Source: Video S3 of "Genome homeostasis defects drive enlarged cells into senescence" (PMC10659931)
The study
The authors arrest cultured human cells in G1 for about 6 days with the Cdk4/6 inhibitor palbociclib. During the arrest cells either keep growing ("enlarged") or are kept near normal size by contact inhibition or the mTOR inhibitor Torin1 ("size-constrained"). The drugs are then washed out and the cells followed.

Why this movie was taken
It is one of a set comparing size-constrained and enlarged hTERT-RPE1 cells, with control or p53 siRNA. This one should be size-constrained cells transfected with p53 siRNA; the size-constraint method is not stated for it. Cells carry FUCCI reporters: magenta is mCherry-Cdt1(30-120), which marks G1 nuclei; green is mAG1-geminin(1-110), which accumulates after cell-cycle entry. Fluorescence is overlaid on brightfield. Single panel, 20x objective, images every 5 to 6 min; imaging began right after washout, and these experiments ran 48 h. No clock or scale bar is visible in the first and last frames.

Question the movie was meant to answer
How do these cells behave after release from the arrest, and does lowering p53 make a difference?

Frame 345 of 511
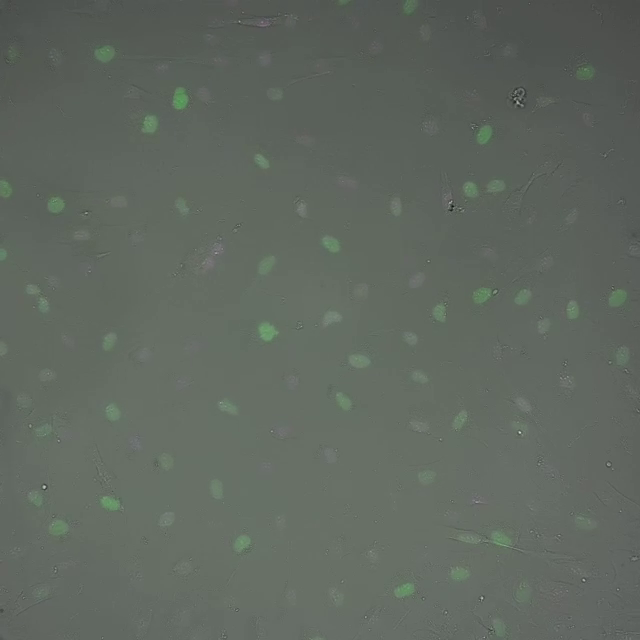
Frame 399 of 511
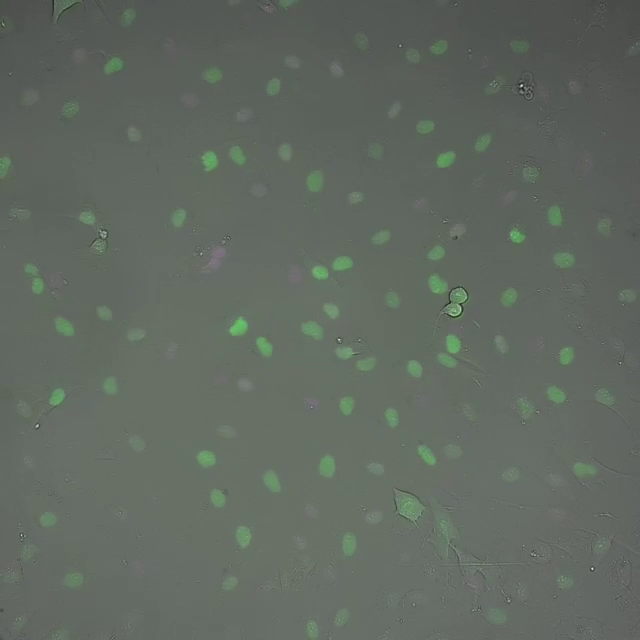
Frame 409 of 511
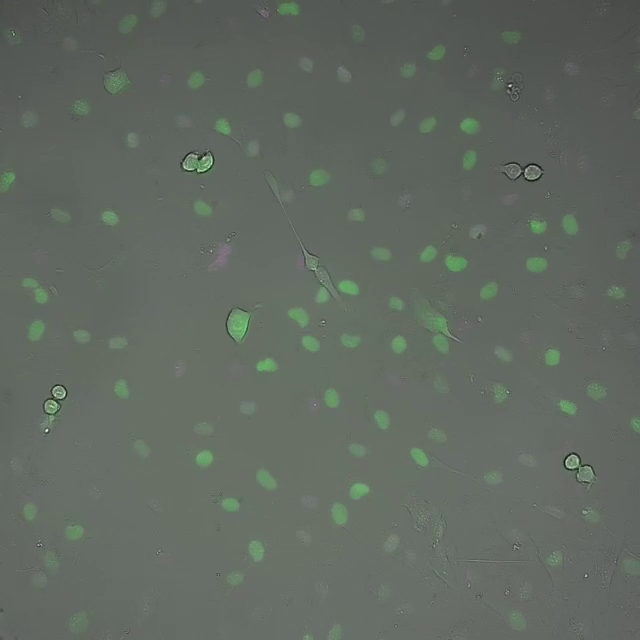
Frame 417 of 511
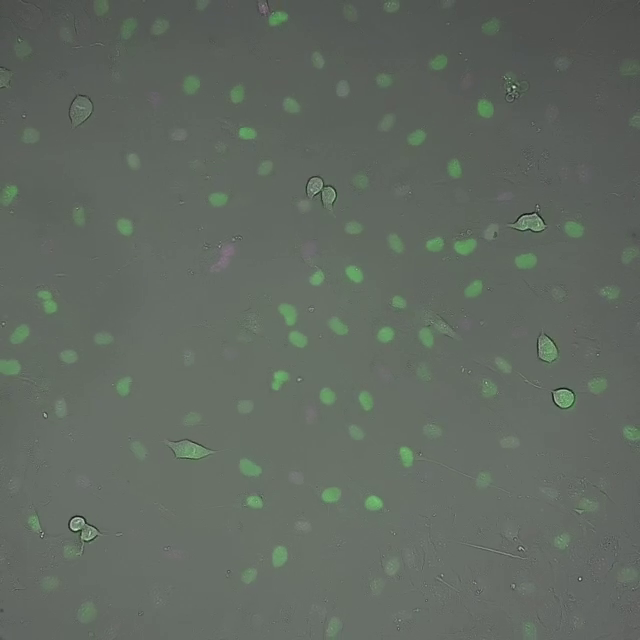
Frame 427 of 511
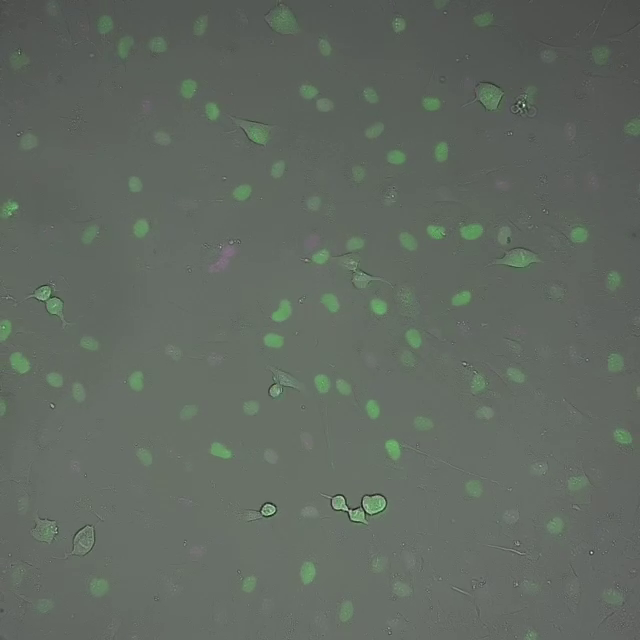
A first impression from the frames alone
Lobed and notched nuclei are much more evident in the second cycle than in the first. Seen: first-cycle geminin-positive nuclei are mostly smooth ovals, whereas several second-cycle nuclei are two-lobed, blebbed or crescent-shaped. Those that could be followed still cleave in two. Established: chromosome missegregation, lamina defects and cytoskeletal compression can all deform nuclei, and in other work release from long Cdk4/6 inhibition causes replication stress. Inference: the first S phase and mitosis after arrest may leave damage that appears one generation later, with p53 loss letting such daughters continue. Crowding or flatter spreading is an ordinary alternative.

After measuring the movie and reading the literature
A few second-cycle nuclei bend, often reversibly
About one in eleven second-cycle nuclei (8 of 87) in these p53-depleted, normal-sized cells becomes clearly bent or lobed for a time, but this is not reliably more than in the first cycle (2 of 41) or with control siRNA (3 of 80), and the cause was not tested.

Human RPE1 cells were held in G1 for six days at near-normal size, depleted of p53 and released. The first reader saw many more lobed nuclei in the second cycle and suspected damage inherited from the first division.

First, what went against the claim. I followed cells, picked out every one whose outline became irregular, and scored them with labels hidden. Clearly lobed nuclei were 2 of 41 first-cycle and 8 of 87 second-cycle cells (p=0.50), against 3 of 80 second-cycle cells with control siRNA (p=0.22) and 3 of 32 and 1 of 57 never-arrested cells early and late. The same test found 8 of 28 in enlarged p53-depleted cells, so it can detect a real case. An earlier single-frame score agreed (p=0.30).

Some evidence points the other way. The median deviation from an ellipse rises slightly, 0.061 to 0.070, in this movie and not in the siRNA control. An automatic threshold gave 11 of 75 tracks against 2 of 65 (p=0.021). These are uncorrected, from one field per condition, and did not hold up as a clear difference once cells were joined and scored blind.

The lobed nuclei are real. Crescents and notches persist for tens of frames. Many change shape: of seven blind-scored lobed cells whose smoothest frame I also viewed, five looked oval there. One crescent became oval and then divided. The most striking crescent was bent from first detection until it rounded up, so I cannot exclude that it inherited its shape from mitosis. All three cells followed to mitosis divided. My numerical smoothness score overstated recovery, so I rely on viewing. Reversible mechanical bending is my inference; force was not imaged, and local crowding did not predict shape.

The source figures I viewed (Figs 1-3, S1, S2) do not plot interphase lobing by generation. They score nearly all first mitoses in this condition as normal, yet show slowed forks in size-constrained cells and pan-nuclear gammaH2AX in a small share of siP53 ones. The nearest opened paper, PMC8922273, reports abnormal nuclei after faulty mitosis in p53-knockout RPE1 cells released from palbociclib. Damage is therefore plausible, but it is untested here: there is no DNA marker, no 53BP1 stain, and I did not trace lobed cells back through their first mitosis.

The shapes are confirmed, the strong increase is not, and the damage reading is unsupported. Replicate fields with a chromatin marker and lineages in both siRNA conditions would settle it.

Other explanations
1. Damage or missegregation from the first post-arrest mitosis, tolerated without p53. About 20% for a meaningful share of lobed nuclei. For: RPE1 p53-KO cells released from palbociclib show it; slower forks in size-constrained cells, and roughly 9% of siP53 size-constrained (Torin1) cells with pan-nuclear gammaH2AX at 10 h, my reading of Fig 3B,D; main vs siControl p=0.021 and 0.043 before blinding. Against: blinded 8/87 vs 3/80 (p=0.22); paper scores nearly all first mitoses here as normal (Fig 2G); recovery to oval in 5/7; 3/3 followed cells divided, which does not exclude damage. DNA marker, 53BP1 and lineage to the first mitosis: not available or not done.

2. Chance and detection only: more cells, touching pairs, noise. About 20%. For: p=0.50, a touching-pair outlier, second-cycle nuclei dimmer (32 vs 40). Against: shift of the median (p=1e-4) and unmistakable persistent examples. It overlaps the favoured reading.

3. Crowding: density rises (0.78 to 1.59 neighbours) but does not predict shape within cycle. About 5%.

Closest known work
PMC8922273 (opened, passages) is nearest: RPE1 after 7 days palbociclib; p53-KO cells go through abnormal mitosis and show abnormal nuclear morphology, gammaH2AX and symmetrical 53BP1 bodies at 48 h. Same: cell type, drug, p53 loss, misshapen nuclei after the first mitosis. Differs: knock-out, no size constraint in passages read, overt damage. Left as new: only that a minority of second-cycle nuclei in size-constrained siP53 cells are bent, often reversibly; not shown to be specific.
PMC10659931 (source, opened): nuclear abnormality after mitosis in enlarged cells, size-constrained essentially normal.
PMC13650492 (abstract only): density-linked nuclear wrinkles, rare in RPE1. PMC5371643, PMC6563141 (abstracts only): nuclear shape diversity; deformation by confinement.

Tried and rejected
Raw solidity of all objects: contaminated by rounding and touching cells. First tracking run gave no output, redone. Colour-difference crops too coarse; green channel used. Smooth-stretch metric as proof of reversibility: overcounts, replaced by viewing. Crowding and brightness: no significant correlation in the main movie, although dimmer nuclei are more irregular in siControl (rho about -0.27). Repeated or spliced frames: none found by frame difference. Local search on micronuclei and missegregation found no size-constrained second-cycle case.

